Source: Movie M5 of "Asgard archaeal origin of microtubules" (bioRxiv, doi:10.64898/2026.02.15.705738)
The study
The authors look for tubulin relatives in the genomes of Asgard archaea and study one pair, AtubA and AtubB, from a Kariarchaeaceae (Heimdallarchaeia) metagenome. The proteins are made in E. coli, purified as AtubAB and examined by biochemistry, electron microscopy and light microscopy.

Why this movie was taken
It is part of the study of filament behaviour in vitro; there are no cells. Red: AtubAB seeds assembled with GMPCPP, a non-hydrolysable GTP analogue, labelled with Alexa Fluor 647 and held on the glass through biotin and NeutrAvidin. Cyan: AtubAB supplied with GTP, about 20% labelled with Atto 488. Imaged by TIRF microscopy at room temperature. Left panel: time-lapse field with a clock in seconds, 0.0 to 1484.8 s, 129 frames, so about 11.6 s apart. Middle and right panels: kymographs of two different filaments from that field (filament axis horizontal, time vertical), black in the first frame. Scale bar 5 µm. The protein is probably untagged AtubAB at 4 µM, but the caption does not say so.

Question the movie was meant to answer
What happens to the cyan signal at each end of the seeds over time, and do the two ends behave alike?

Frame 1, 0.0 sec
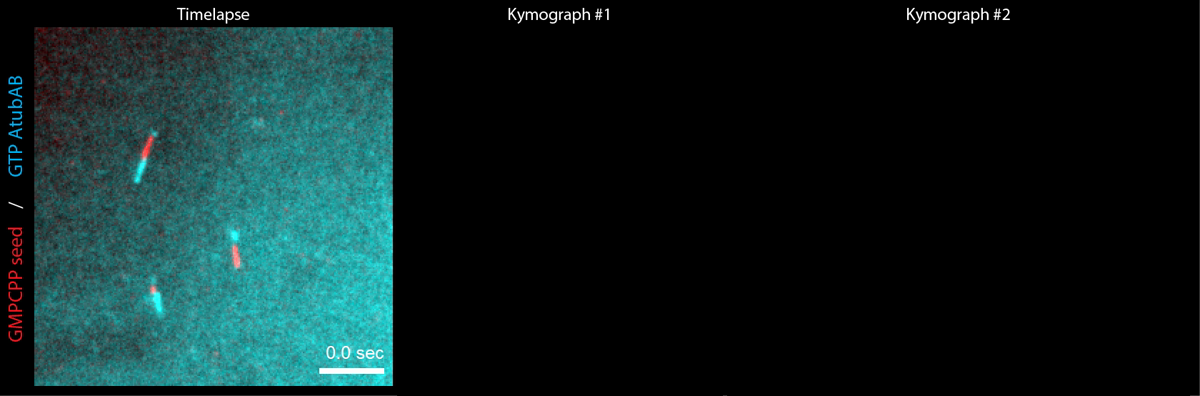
AtubA and AtubB are archaeal tubulin relatives, and here they polymerise outside any cell. In eukaryotic tubulin, heterodimers join head to tail, so a filament has two chemically different ends. GTP-bound subunits add at the ends, and hydrolysis within the lattice weakens it, so an end that loses its GTP-rich cap can switch abruptly to shortening. AtubAB probably follows similar logic, and this assay tests that. The GMPCPP seeds cannot readily hydrolyse their nucleotide, so they should stay as stable, glass-anchored templates, while the GTP-AtubAB added to them is free to grow, hydrolyse and fall away.

Assembly has already begun at clock zero. All three seeds carry GTP-AtubAB, and it is unevenly shared. The upper seed has an extension of nearly 2 µm at one end and only a small spot at the other. The lower, very short seed has a similarly long extension at one end and a faint trace opposite. The middle seed has a short segment at one end and looks bare at the other. Free labelled subunits produce the surrounding haze, which could hide short or dim extensions. The ends already look unequal, but one frame cannot show whether any is growing, pausing or shrinking, or which subunit each end exposes.

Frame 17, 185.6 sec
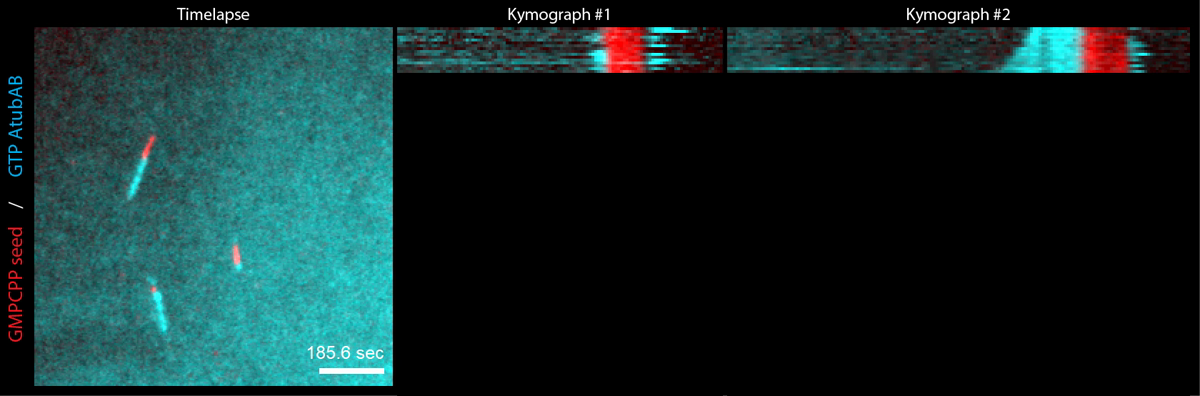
The two ends of the AtubAB filaments are now behaving differently: one grows slowly and persistently, while the other repeatedly gains and loses segments. On the upper seed, the long GTP-AtubAB extension lengthens from about 2 µm to nearly 3.5 µm, close to 0.5 µm per minute, and kymograph 2 shows this as a sloping edge with no collapse. The lower seed's extension reaches just over 3 µm by about 115 s and shows no clear gain after that. The middle seed, probably the one in kymograph 1, acquires only a short stub at its matching end.

At the opposite ends, growth is faster and does not last. The lower seed's segment lengthens from under 1 µm to a little over 2 µm between 35 and 81 s, about 2 µm per minute, and is almost gone one frame later. The middle seed loses a segment of about 2 µm by 23 s, then regrows and loses shorter ones. Such turnover suggests rapid growth and frequent catastrophe, probably from early loss of a GTP-rich cap, though free tips swinging out of the thin TIRF layer could contribute. The seeds persist, consistent with GMPCPP stabilisation. Which subunit each end exposes remains unknown.

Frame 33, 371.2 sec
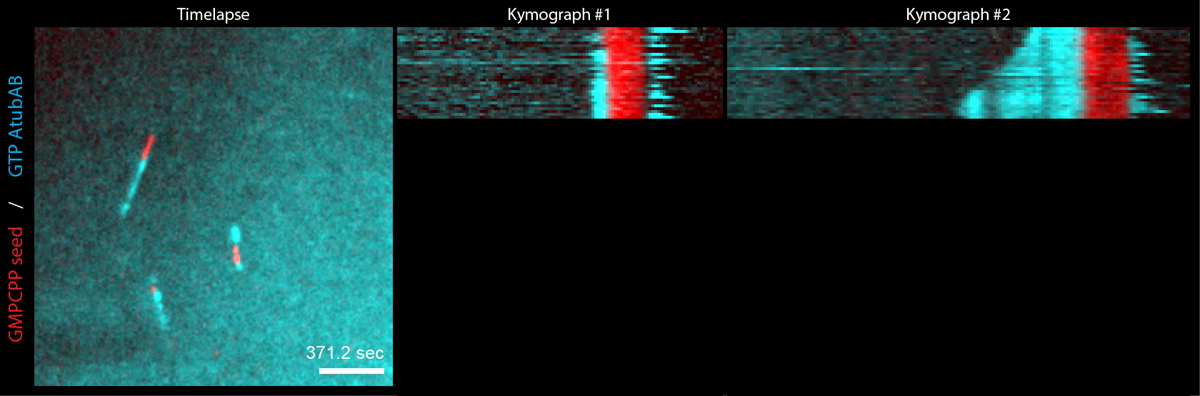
The slow end of AtubAB remains the persistent one. On the upper seed its GTP-AtubAB extension reaches nearly 5 µm, with no collapse in kymograph 2. Most of the gain comes before about 290 s; the visible tip then stays near 5 µm for more than a minute, either a pause or growth hidden by a lifted end. A bright stretch near the tip appears abruptly and then stays put, so this part of the filament probably settled onto the glass, inside the TIRF layer. Bands nearer the seed also stay put, which argues for growth at the tip rather than sliding of the filament. The lower seed's extension is dimmer distally and shows no clear gain, perhaps from a pause or lifting.

The opposite ends keep cycling. The upper seed's segment lengthens from under 1 µm at 290 s to nearly 2 µm at 336 s, and is gone in the next frame. The middle seed repeatedly loses its segment, then from 325 s regrows one of a little under 2 µm in about 45 s, roughly four times faster than persistent-end growth. Repeated regrowth from the same seed ends suggests that catastrophe removes the GTP-grown lattice but spares the GMPCPP template.

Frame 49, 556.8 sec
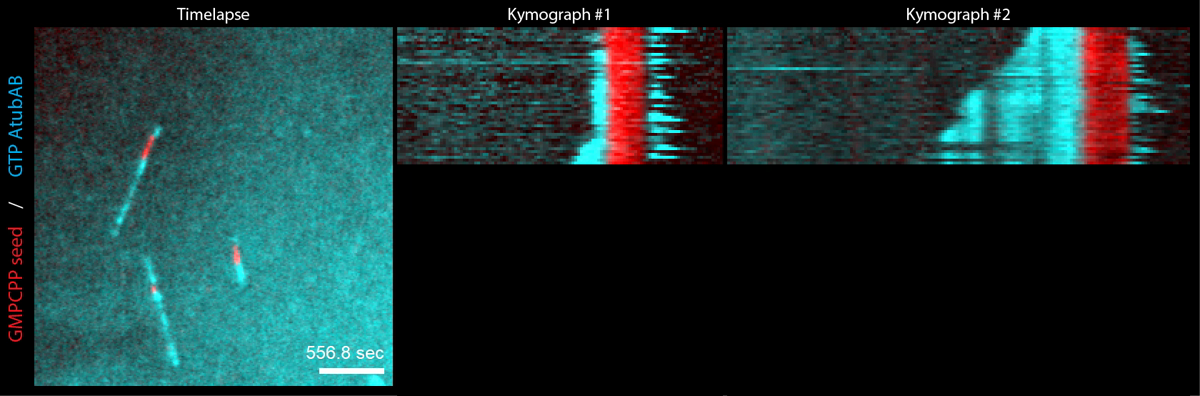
The persistent end of AtubAB is still gaining length on all three seeds, and its dimming comes mostly from filament movement rather than disassembly. The upper seed's GTP-AtubAB extension reaches a little over 6 µm, up by roughly 1.5 µm. In kymograph 2 its distal part fades and returns at full length several times after about 460 s, within a frame or two, so it probably swung out of the TIRF layer. The lower seed's extension also fades, then reappears at almost 6 µm, so its apparent stall earlier was probably lifting, not a pause. The middle seed's stub dims between about 390 and 440 s, then starts lengthening at about 450 s and exceeds 1.5 µm, which suggests that a paused tip can resume growth.

The opposite ends stay dynamic. The middle seed builds segments of nearly 2 µm by 418 and 487 s, each gone in the next frame, and another of about 1.5 µm is lost after 522 s. The lower seed's segment lengthens from under 1 µm to about 2.4 µm between 510 and 557 s, about 2 µm per minute and several times faster than persistent-end growth. Such gradual advance over five frames indicates assembly, because a segment swinging back into view would reappear at full length.

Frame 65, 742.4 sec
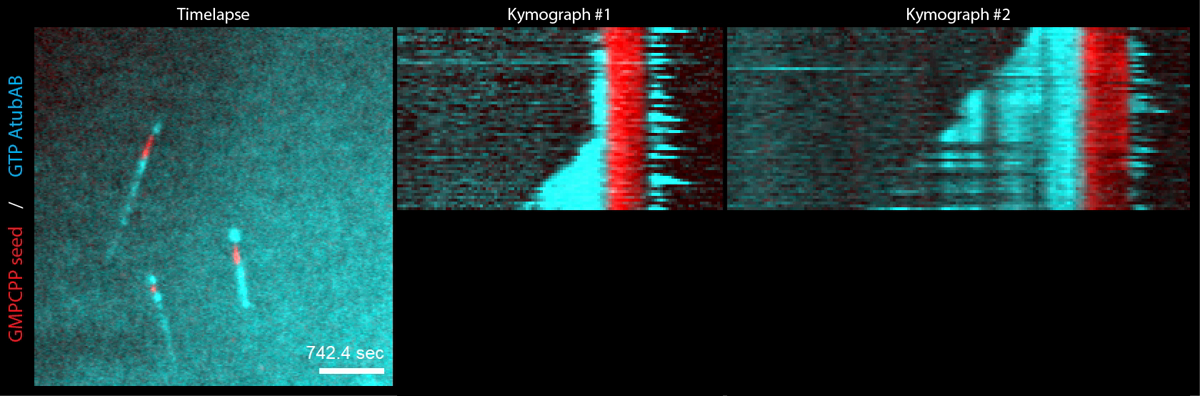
The persistent end of AtubAB keeps adding subunits without catastrophe. The middle seed shows this best: its GTP-AtubAB extension roughly doubles to about 3.6 µm, at nearly 0.6 µm per minute. Once its pause ended, this tip grew at least as fast as an established one. A brief stall near 690 s in kymograph 1 gives way to a dim, longer tip, so the tip may simply have lifted. The upper seed's extension reaches about 8 µm between fadings, still averaging about 0.5 µm per minute since the start. The lower seed's extension reaches nearly 7 µm at 673 s and is too dim to judge now.

The opposite ends keep cycling. The lower seed's segment grows on to about 3 µm by 580 s, the longest yet, and most of it is gone in the next frame; it regrows to about 2 µm by 638 s and is lost again by 650 s. The middle seed's segment follows the same course, lengthening from under 1 µm to a little over 2 µm between 592 and 626 s, lost by 650 s and regrowing from 719 s. A bright seedless rod crosses the field edge at 603 s and a dimmer one of about 6 µm appears at 650 s, probably drifting past after spontaneous nucleation or detachment.

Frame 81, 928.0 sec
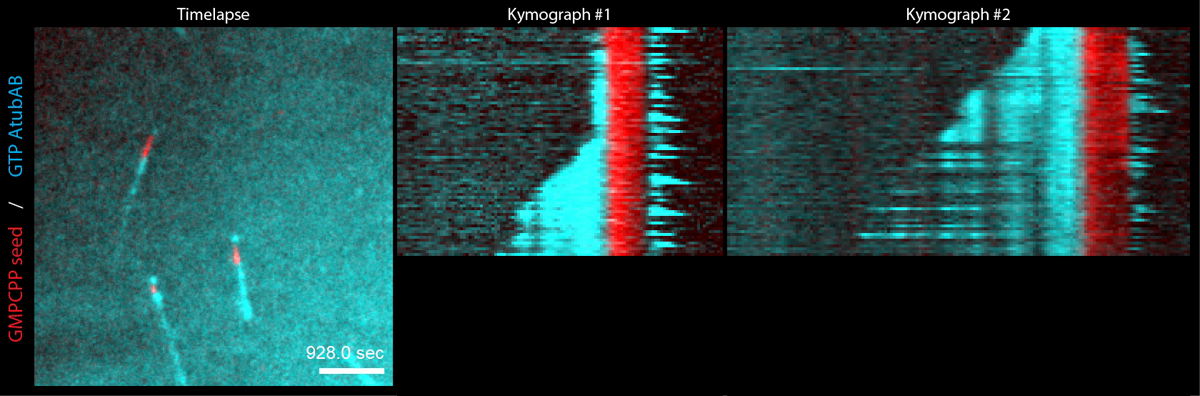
The persistent end of AtubAB keeps lengthening on all three seeds, with one clear interruption. The middle seed's GTP-AtubAB extension grows from about 3.6 to 4.6 µm, but its edge in kymograph 1 stalls from roughly 760 s, retreats by about 0.3 µm, and regains its earlier length only near 850 s. The lattice behind the tip also turns patchy, so lifting may hide part of it. Yet the tip resumes from where it stopped instead of reappearing longer, which favours a real pause or small loss. There is no collapse to the seed.

The upper seed's extension reaches about 9 µm at 893 s, visibly curved. The long filament is probably held mainly at its seed, so it bends off the kymograph 2 axis, and that edge now underreports growth. The lower seed's extension reaches 7 µm or more and runs out of the field.

The opposite ends remain short-lived. The middle seed loses a segment of about 2 µm by 766 s and another of about 1.5 µm after 835 s, regrows to nearly 2 µm by 882 s, and has lost that by 905 s. Thus even after 15 minutes, catastrophe and regrowth continue at this end, so the supply of polymerisable AtubAB is not exhausted. Unseeded filaments more than 6 µm long pass through at 870 and 905 s.

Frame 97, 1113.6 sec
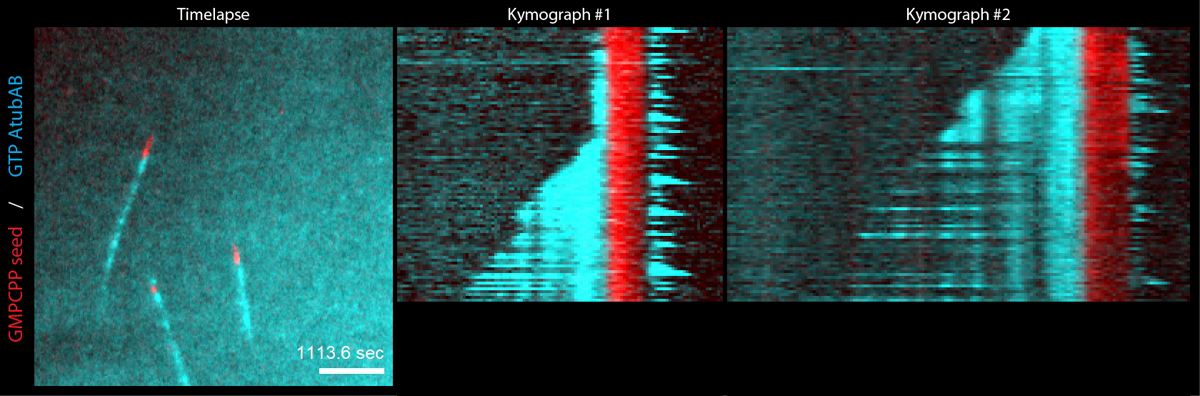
The persistent end of AtubAB is still adding subunits about as fast as before, and no extension has collapsed. The middle seed's GTP-AtubAB extension grows from about 4.6 to nearly 6 µm, a little over 0.4 µm per minute, so its earlier stall left no lasting defect at the tip. Its outer half now flickers in kymograph 1 but returns at full or greater length, as the upper seed's did once it grew long, probably because a longer free stretch swings more readily. The lower seed's extension nearly vanishes around 1021-1032 and 1079 s and is back within a frame, too fast for regrowth at this rate. The upper seed's extension reaches nearly 11 µm.

The opposite end stays unstable. The middle seed's segment advances from about 1 µm at 951 s to a little over 2 µm at 998 s, then is gone in the next frame, so if this was shrinkage it ran at more than 10 µm per minute. The upper seed's segment reaches nearly 2 µm by 1032 s and is lost by 1056 s. Kymograph 1 shows a sloped advance followed by abrupt loss, the sawtooth expected of catastrophe, probably after the GTP-rich cap fails.

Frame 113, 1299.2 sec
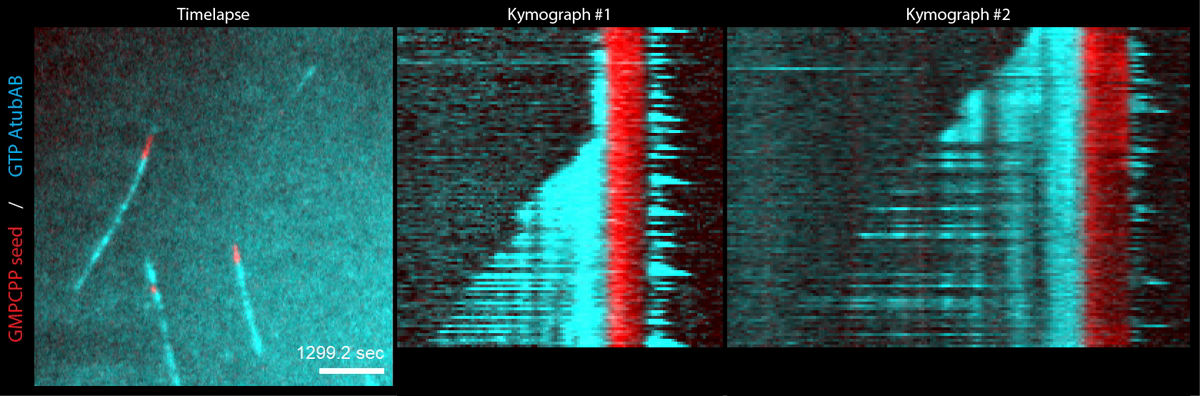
The persistent end of AtubAB keeps growing at an almost unchanged rate, still without catastrophe. The middle seed's GTP-AtubAB extension goes from nearly 6 to a little over 7 µm, roughly 0.45 µm per minute, and the upper seed's reaches nearly 12 µm. Both now curve gently, and kymograph 1's outer half still alternates between lost and full-length signal, as expected of a flexible filament moving through the TIRF layer.

The opposite ends still turn over. The middle seed loses a segment of about 1.4 µm by 1206 s, builds another that lengthens to about 2 µm by 1288 s, and has lost it now. The upper seed's segment reaches nearly 2 µm at 1206 s and is gone in the next frame. The lower seed's grows steadily from about 1 µm at 1241 s to a little over 2 µm.

A seedless filament of nearly 10 µm appears at 1148 s, with others later. It shines brighter than the seeded extensions, so it may be a bundle or lie flatter on the glass; it probably nucleated spontaneously, although detachment or end-to-end joining is possible. Steady seeded growth suggests that such filaments have not greatly depleted the subunit pool.

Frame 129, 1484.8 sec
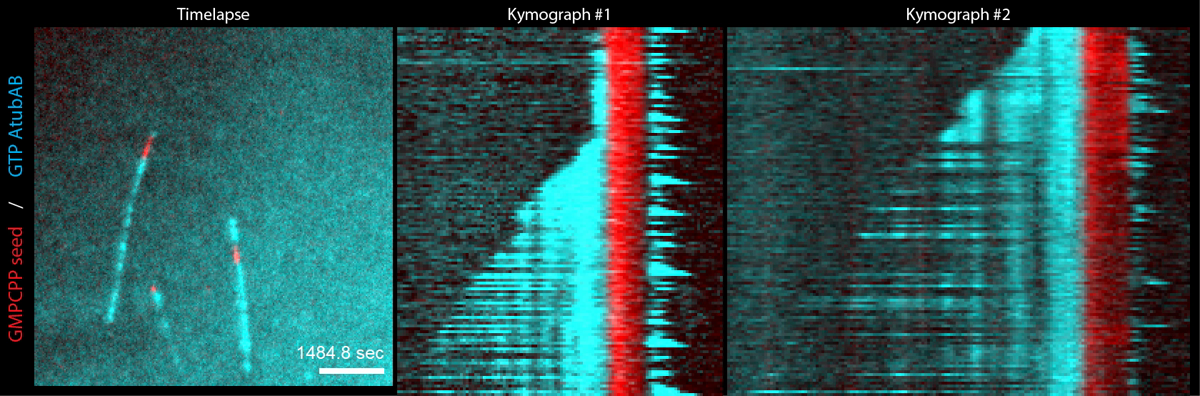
The two AtubAB ends keep their separate behaviours to the last frame: subunit addition outpaces loss at the persistent end, while the other still assembles and collapses. On the middle seed, the persistent GTP-AtubAB extension grows from a little over 7 to about 8.5 µm, as before. The upper seed's goes from nearly 12 to almost 13 µm, perhaps a little slower. The upper extension dims along much of its length several times, for example around 1357 and 1427-1438 s, then returns longer and at a new angle, so it swung about its anchored seed rather than depolymerising. The lower extension is dim again.

At the opposite ends, the middle seed's segment lengthens from under 1 µm at 1438 s to a little over 2 µm, nearly 2 µm per minute, as fast as in the first minutes, while the lower seed loses a segment of about 1.6 µm in the last frame.

Over nearly 25 minutes, the ends do not behave alike. In eukaryotic microtubules the plus end usually grows faster and is more dynamic, so the cycling end is plus-like in that sense. A related Heimdallarchaeal α/β-tubulin likewise grows steadily at one end while the faster end follows a sawtooth [PMC13371889]. Probably the ends differ in how well they hold a GTP-rich cap, but neither the cap nor the exposed subunits are seen here.

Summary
AtubAB subunits add to both ends of glass-anchored GMPCPP seeds, and GTP hydrolysis probably makes the new lattice prone to collapse. All three seeds already carried GTP-AtubAB at 0 s. One end grew persistently at about 0.45 µm per minute. The upper seed's extension went from about 2 µm to almost 13 µm by 1484.8 s. The middle seed's stayed a short stub until about 450 s, then grew at 0.4-0.6 µm per minute, with one stall near 760-850 s, to about 8.5 µm. The lower seed's passed 7 µm by about 800 s, but it often dimmed and left the field.

The opposite ends repeatedly grew segments of up to about 3 µm, at roughly 1.8 µm per minute (25 growth runs, mostly 1.4-2.4), and lost them within a frame or two, throughout the movie. The seeds endured as templates for regrowth. Long extensions faded and returned at full length within a few frames, too fast for regrowth at the measured rate, so free filament swinging out of the TIRF layer explains most of the dimming.

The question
The two ends do not behave alike. One adds GTP-AtubAB slowly and persistently with no collapse to the seed, while the other grows about four times faster and cycles through abrupt loss, resembling dynamic instability. The movie answers this clearly. Kymograph 1 from about 450 s shows the contrast best, with a steady slope on one side and a sawtooth on the other; kymograph 2 shows it before 300 s. About 40 losses of 1 µm or more occur in a single frame interval, and only seven are reversed in the next frame. Regrowth is usually gradual, which argues against lifting as the main cause. Segments at 81, 580, 998 and 1288 s, each nearly gone or absent in the next frame, show it in the field.

It answers only partly for shrinkage: losses finish within one 11.6 s interval, so only a lower limit of about 10 µm per minute is available. Short segments are hard to score, lifting hides tips, and only three seeds are seen. The exposed subunits and any GTP cap remain unknown.

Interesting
1. The persistent end shows no catastrophe, although microtubule minus ends in vitro can undergo it [PMC3921467]. A related Heimdallarchaeal tubulin also showed none at its slow end, yet both its ends shortened rapidly once free subunits were washed out [PMC13371889]. So the slow end of AtubAB may likewise depend on continued subunit supply rather than on an inherently stable lattice. The absence is fairly sure, the cause unknown. Subunit washout, and laser cutting to expose a fresh plus-like end, would test this.

2. The middle seed's persistent end stayed short for more than 7 minutes, dimmed, then grew at the usual rate. It stalled again near 760-850 s and resumed without catching up. A tip defect or contact with the glass may have blocked addition. The pauses are clear, but they come from one seed. Many seeds, sparser anchoring and faster imaging would show whether pausing is intrinsic.

3. Extensions around 10 µm curve visibly, whereas microtubules this long usually look nearly straight. Another movie of this study (M3) draws AtubAB as a mini microtubule of four protofilaments, and a related four-protofilament tubulin has a persistence length of about 0.5 mm, against 1-10 mm for microtubules [PMC13371889]. The upper filament's bearing 8 µm out varies by about 4°, which fits a value of that order if the bending is thermal. I am moderately sure, since seed wobble, anchoring or flow could add to it. Persistence-length measurements of AtubAB beside microtubules would test this.

